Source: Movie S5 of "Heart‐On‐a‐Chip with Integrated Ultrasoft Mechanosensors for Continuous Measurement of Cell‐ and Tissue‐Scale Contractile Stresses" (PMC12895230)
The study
The authors embed neonatal rat ventricular heart muscle cells (with some remaining non-muscle cells) in a fibrin/Geltrex hydrogel, grow the tissue as a strip between two flexible silicone (PDMS) pillars, and measure its mechanics and function. They compare gels made with different fibrinogen concentrations (2.5, 5 and 10 mg/ml).

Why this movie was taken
It is part of the assessment of calcium handling in different gels. It shows a 5 mg/ml (F5) tissue on day 7 of culture, with no drug and no external pacing. The tissue was loaded with the calcium indicator dye Fluo-4 AM (green, brighter when intracellular calcium rises) and filmed live in Tyrode's buffer on a wide-field fluorescence microscope. Single panel, one colour. Recording was at 50 frames per second according to the methods; whether the file keeps every frame at that rate is not stated, and no clock is printed. Scale bar 250 µm.

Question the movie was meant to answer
Does the calcium signal in the tissue change over time, and if so, how is any change distributed in space and time?

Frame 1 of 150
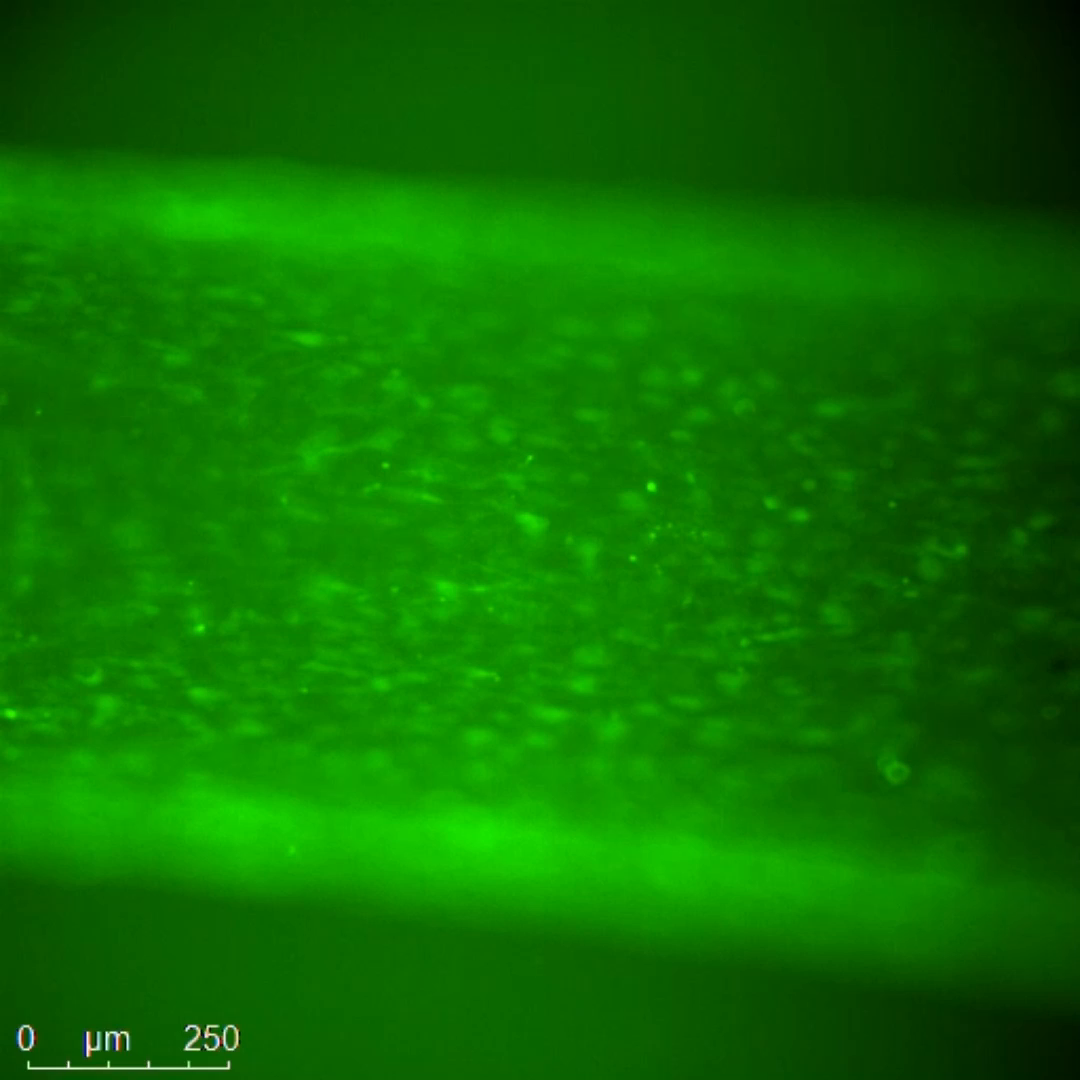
Neonatal rat heart muscle cells, with some non-muscle cells among them, have spent a week in a fibrin/Geltrex gel strip pulled taut between two flexible pillars. In heart muscle generally, an action potential opens L-type calcium channels, and the small entry triggers a larger release from the sarcoplasmic reticulum through ryanodine receptors. Calcium then binds troponin and the cell shortens, until SERCA and the sodium-calcium exchanger clear it. Gap junctions pass excitation from cell to cell, so a well-coupled tissue fires almost as one. With no pacing or drug, any rise in Fluo-4 here must come from the tissue's own activity, and its spread will show whether the cells are coupled.

At this moment many cells in the strip's interior are elongated along its long axis, as expected if they align with the tension between the pillars, while others look rounder. The strip is roughly 0.9 mm wide, and its blurred, brighter margins probably hold more dye-loaded cells in depth, out of focus; they need not have higher calcium. Small intense spots may be dying cells or debris. One frame of a non-ratiometric dye cannot say whether the tissue is resting or mid-transient, so this serves as a reference level.

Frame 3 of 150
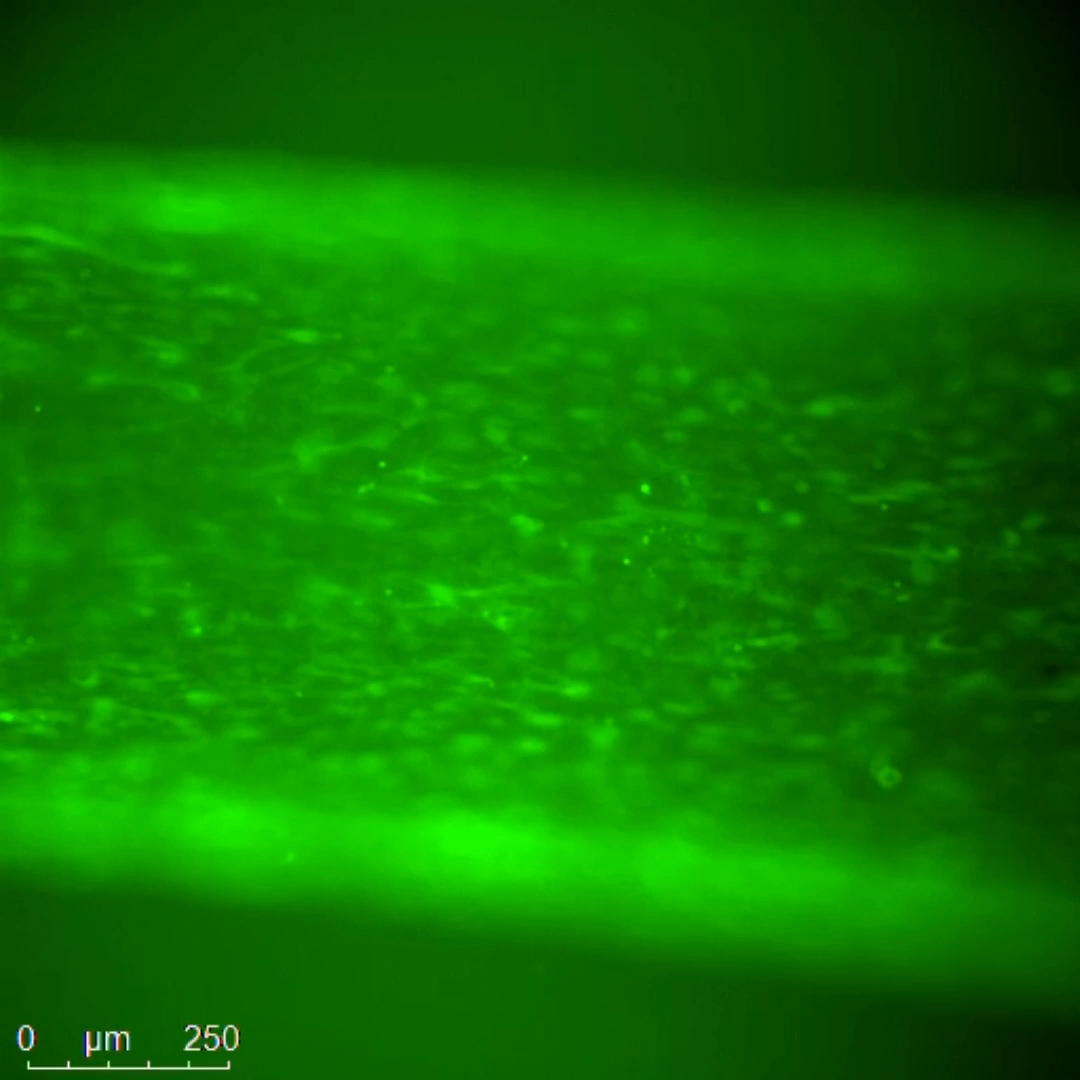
The tissue has fired a spontaneous beat: calcium rises across the strip while the muscle is already shortening. Fluo-4 holds steady from frame 1 to 2, so that was the low level between beats, although the tissue still slides about 2 µm along its axis, perhaps the end of recoil from an earlier beat. By frame 3 Fluo-4 is brighter along both margins and in many interior cells, while the gel-free surroundings stay unchanged. Landmarks also draw together along the strip's axis by about 0.6%, and the strip widens by about 2%, from 874 to 894 µm. Contracting cells nearly conserve volume, so the strip has probably become thinner in depth.

The rise fills the whole field within one frame step, with no visible front, which fits cells coupled by gap junctions; a faster wave would be missed. Shortening normally lags calcium, so seeing both at once suggests this step may cover more than 20 ms.

Slender cells newly visible near one margin and in the interior are probably myocytes that were dim at low calcium, though contraction could have moved some into focus.

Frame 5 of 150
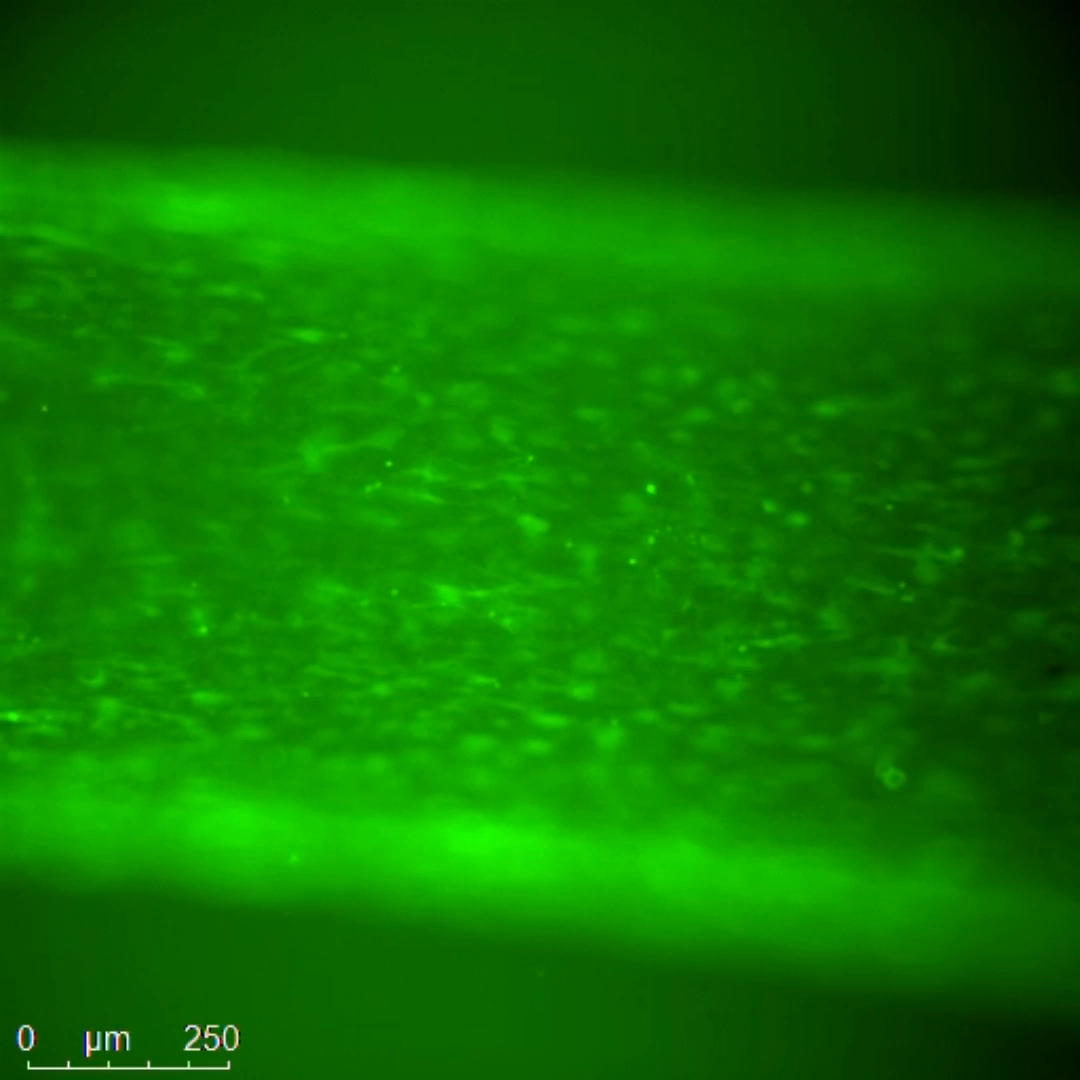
The myocytes have begun to clear their calcium while the muscle reaches its greatest shortening. Over these two steps Fluo-4 falls modestly along both margins and in many interior cells, so of the frames so far, frame 3 holds the highest signal. SERCA pumping calcium back into the sarcoplasmic reticulum, with help from the sodium-calcium exchanger, would explain the fall.

The slender cells that appeared in frame 3 now fade, although the strip stays just as wide as it was then. This supports their being myocytes following the transient, rather than cells lifted into focus by the contraction.

Mechanically, landmarks slide steadily along the strip's axis by about 6-7 µm, with little difference between the interior and the tissue near the margins. Their spacing tightens slightly further, so this part of the tissue has not yet relengthened. Probably muscle outside the field is still pulling it, or the two ends are relaxing unequally. Force outlasting the calcium peak is expected, since crossbridges take time to detach.

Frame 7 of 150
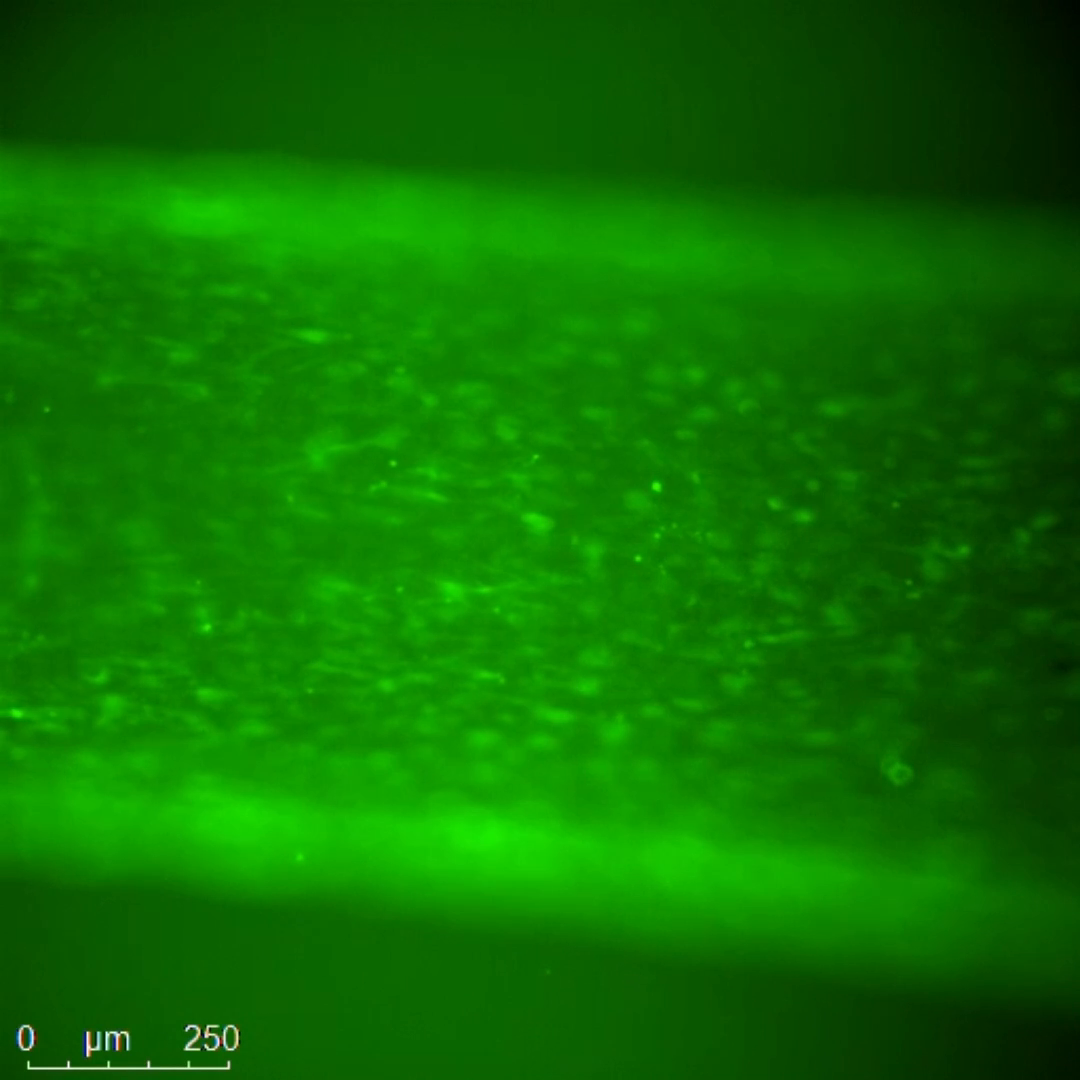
The muscle has begun to relax as its calcium keeps falling. Fluo-4 dims a little further along both margins and in the interior, with no visible front, and the slender cells near one margin, which lit up in frame 3, have faded almost into the background.

The strip's slide along its axis continues into frame 6 as a nearly uniform shift of about 4-7 µm, then almost stops. By frame 7 landmarks have moved slightly apart along the axis, by under 1%, and the two margins have drawn closer together. This reverses the frame 3 change, so this region is now relengthening and thinning.

Falling calcium lets troponin release its bound calcium, so fewer crossbridges form and those attached detach. The bent pillars, and probably the stretched fibrin gel, can then pull the muscle back out. Relengthening starts after the calcium decline, as expected if force decays later than calcium. Some of the local dimming could come from cells moving out of focus.

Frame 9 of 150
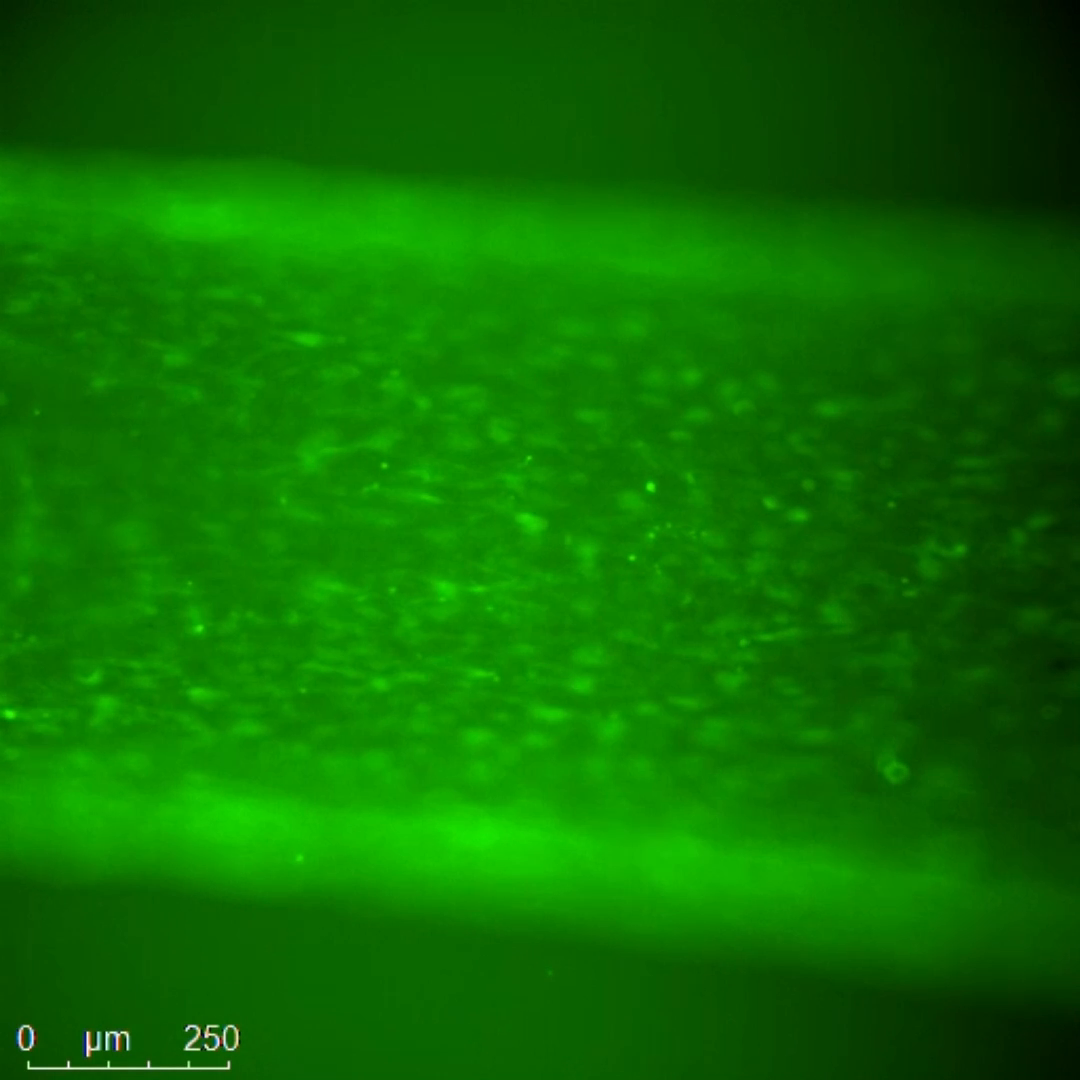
The muscle finishes relaxing, and its mechanical recovery now outpaces what little calcium change remains. Landmarks all slide toward the same end of the strip, by about 8 µm at that end of the interior but only about 4 µm at the other. The region is therefore relengthening by roughly another 0.4%, which brings spacing and width back to within about 0.1% of frame 2. The strip also narrows: cells near one margin shift a few micrometres inward while those toward the opposite margin hardly move across it, as expected when nearly incompressible tissue is stretched back out. The motion continues through both steps without an abrupt recoil, which suggests that detaching crossbridges and tissue viscosity slow the return toward the pillars.

Fluo-4 falls only slightly, in the interior and along the margins, so the myocytes have probably cleared most of their calcium. A few thin processes fade further, though sideways and focal motion could account for that. No cell or region brightens, so there is no sign of a local extra release or a new beat.

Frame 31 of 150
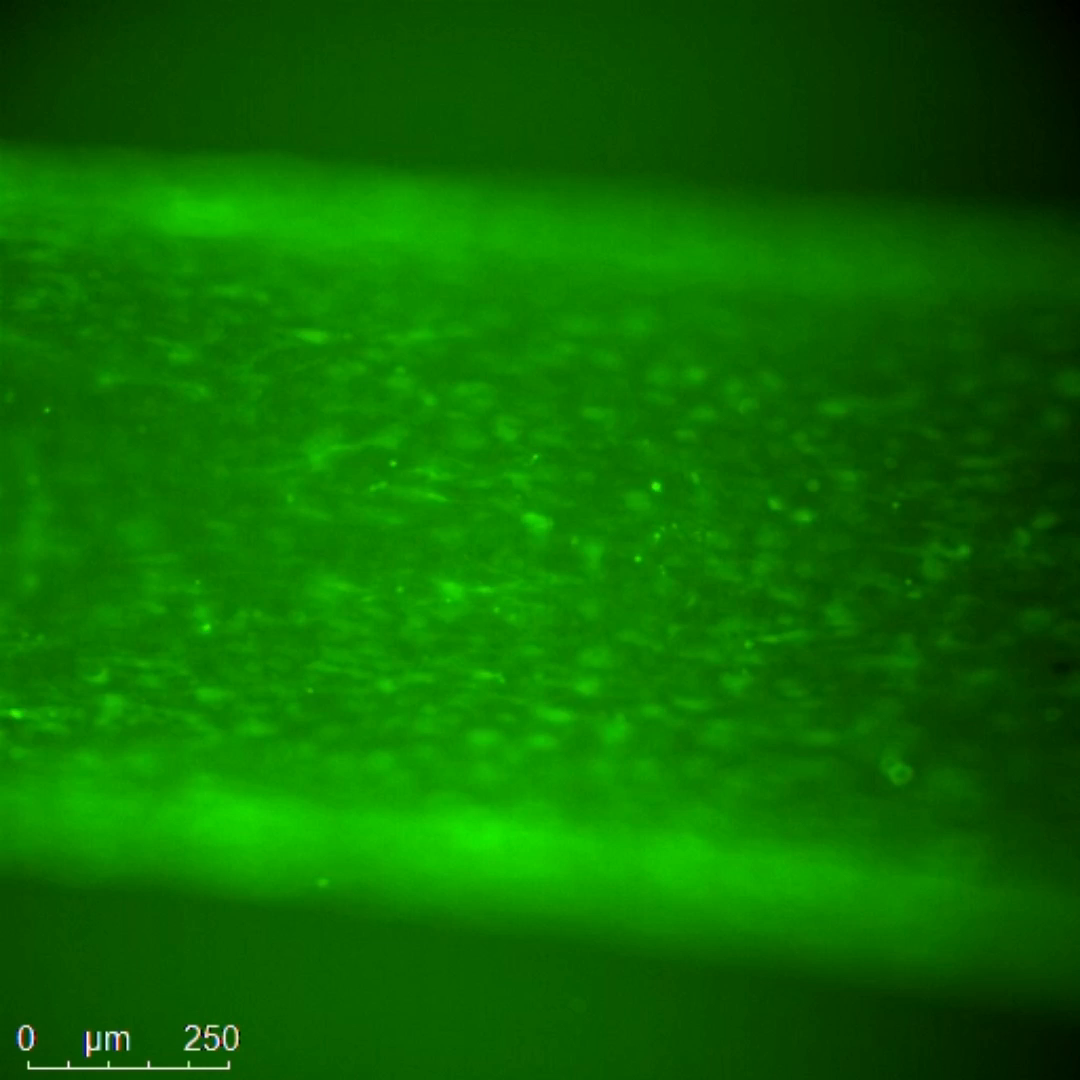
The tissue is beating repeatedly under its own pacemaking, and excitation now shows a direction. At frame 10 sampling caught an upstroke partway: interior cells toward one end of the strip had completed about 40% of their calcium rise and those toward the other end only about 20%. Frames 18 and 26 catch later beats, and in frame 26 the rise is almost complete everywhere in one step. The fast rise fits triggered calcium release; the slower fall through frame 31 fits pumping by SERCA and the exchanger. The slender cells near one margin brighten again in frame 26 before the strip has widened much, which strengthens their identification as myocytes.

As calcium starts up in frame 10, landmarks slide about 5 µm toward the leading end and move slightly apart. Muscle nearer that end, partly outside the field, is therefore probably already shortening and stretching this region, which shortens itself a step later. In frame 26 the jerk is about 8 µm, and the tissue then slides back past its starting point.

Upstrokes fall about eight frames apart. At 20 ms per frame that would be about 6 beats per second; other rat engineered heart tissue beats at 4.4-4.6 Hz within bursts (PMC4160570), so the frame interval may be longer. Frame 31 is only slightly dimmer than frame 9, giving no clear sign of calcium overload or rundown.

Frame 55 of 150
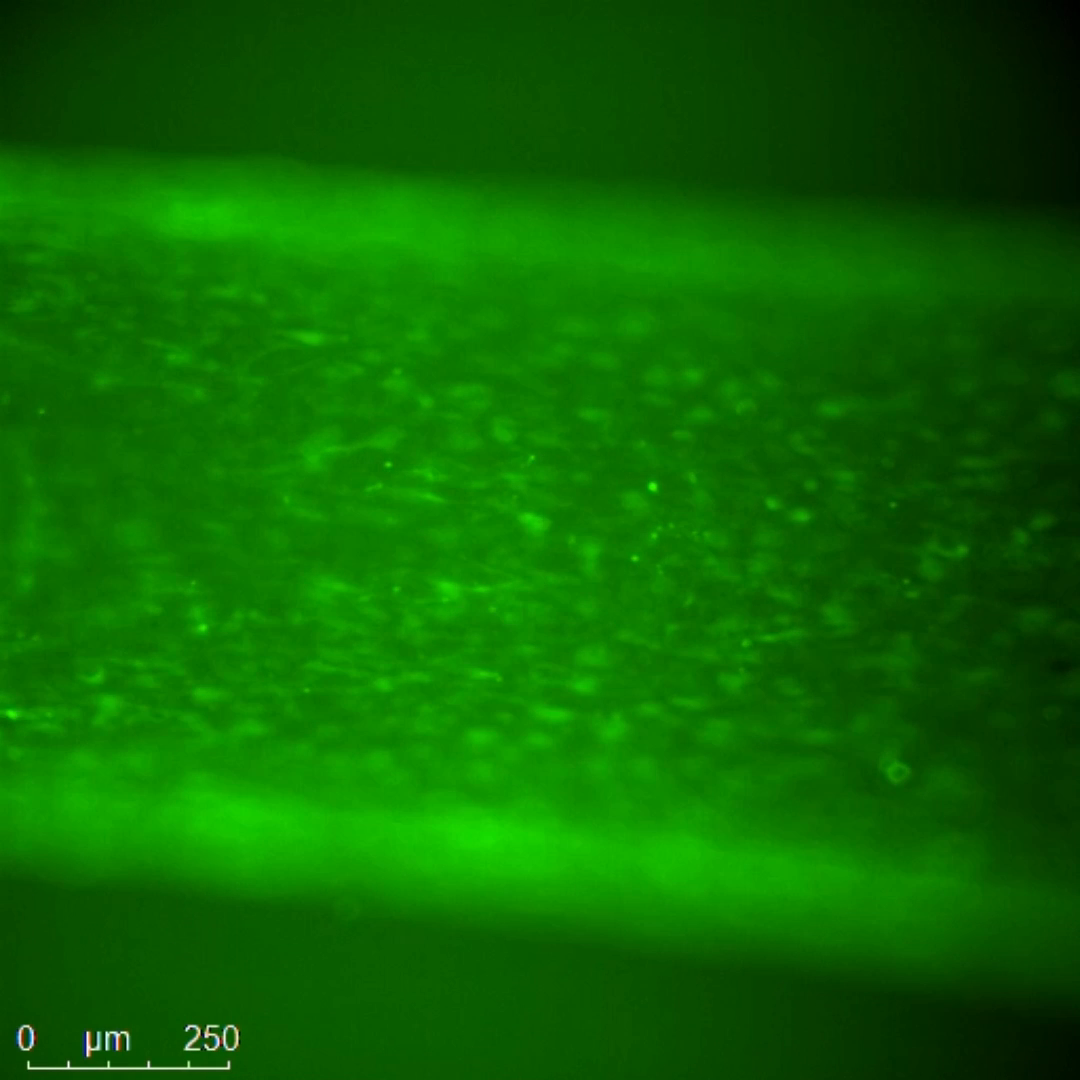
The tissue keeps its own rhythm, and each beat again activates one end of the visible strip slightly before the other. In frame 33, caught at the very start of an upstroke, interior cells toward the leading end have made about 20% of their rise and those toward the other end about 10%. Fluo-4 is then low in frames 47-49 and rises in frame 50, reaching about 87% of its peak at the leading end and 76% at the other. It peaks near frame 51 and falls gradually to frame 55. The order is the same as at frame 10, which fits one pacemaking source beyond that end, exciting myocytes through gap junctions. The delay is only a small fraction of a frame, so its speed is poorly constrained. The slender cells near one margin light up again.

Upstrokes at frames 3, 26 and 50 fit beats just under eight frames apart. Landmarks jerk about 6 µm toward the leading end in frame 50, without yet drawing together, and have slid back past their starting point by frame 53, so coupling to contraction persists. Frame 55, slightly later in its beat than frame 31, is a little dimmer, as are the gel-free surroundings, favouring bleaching or illumination drift over calcium loss.

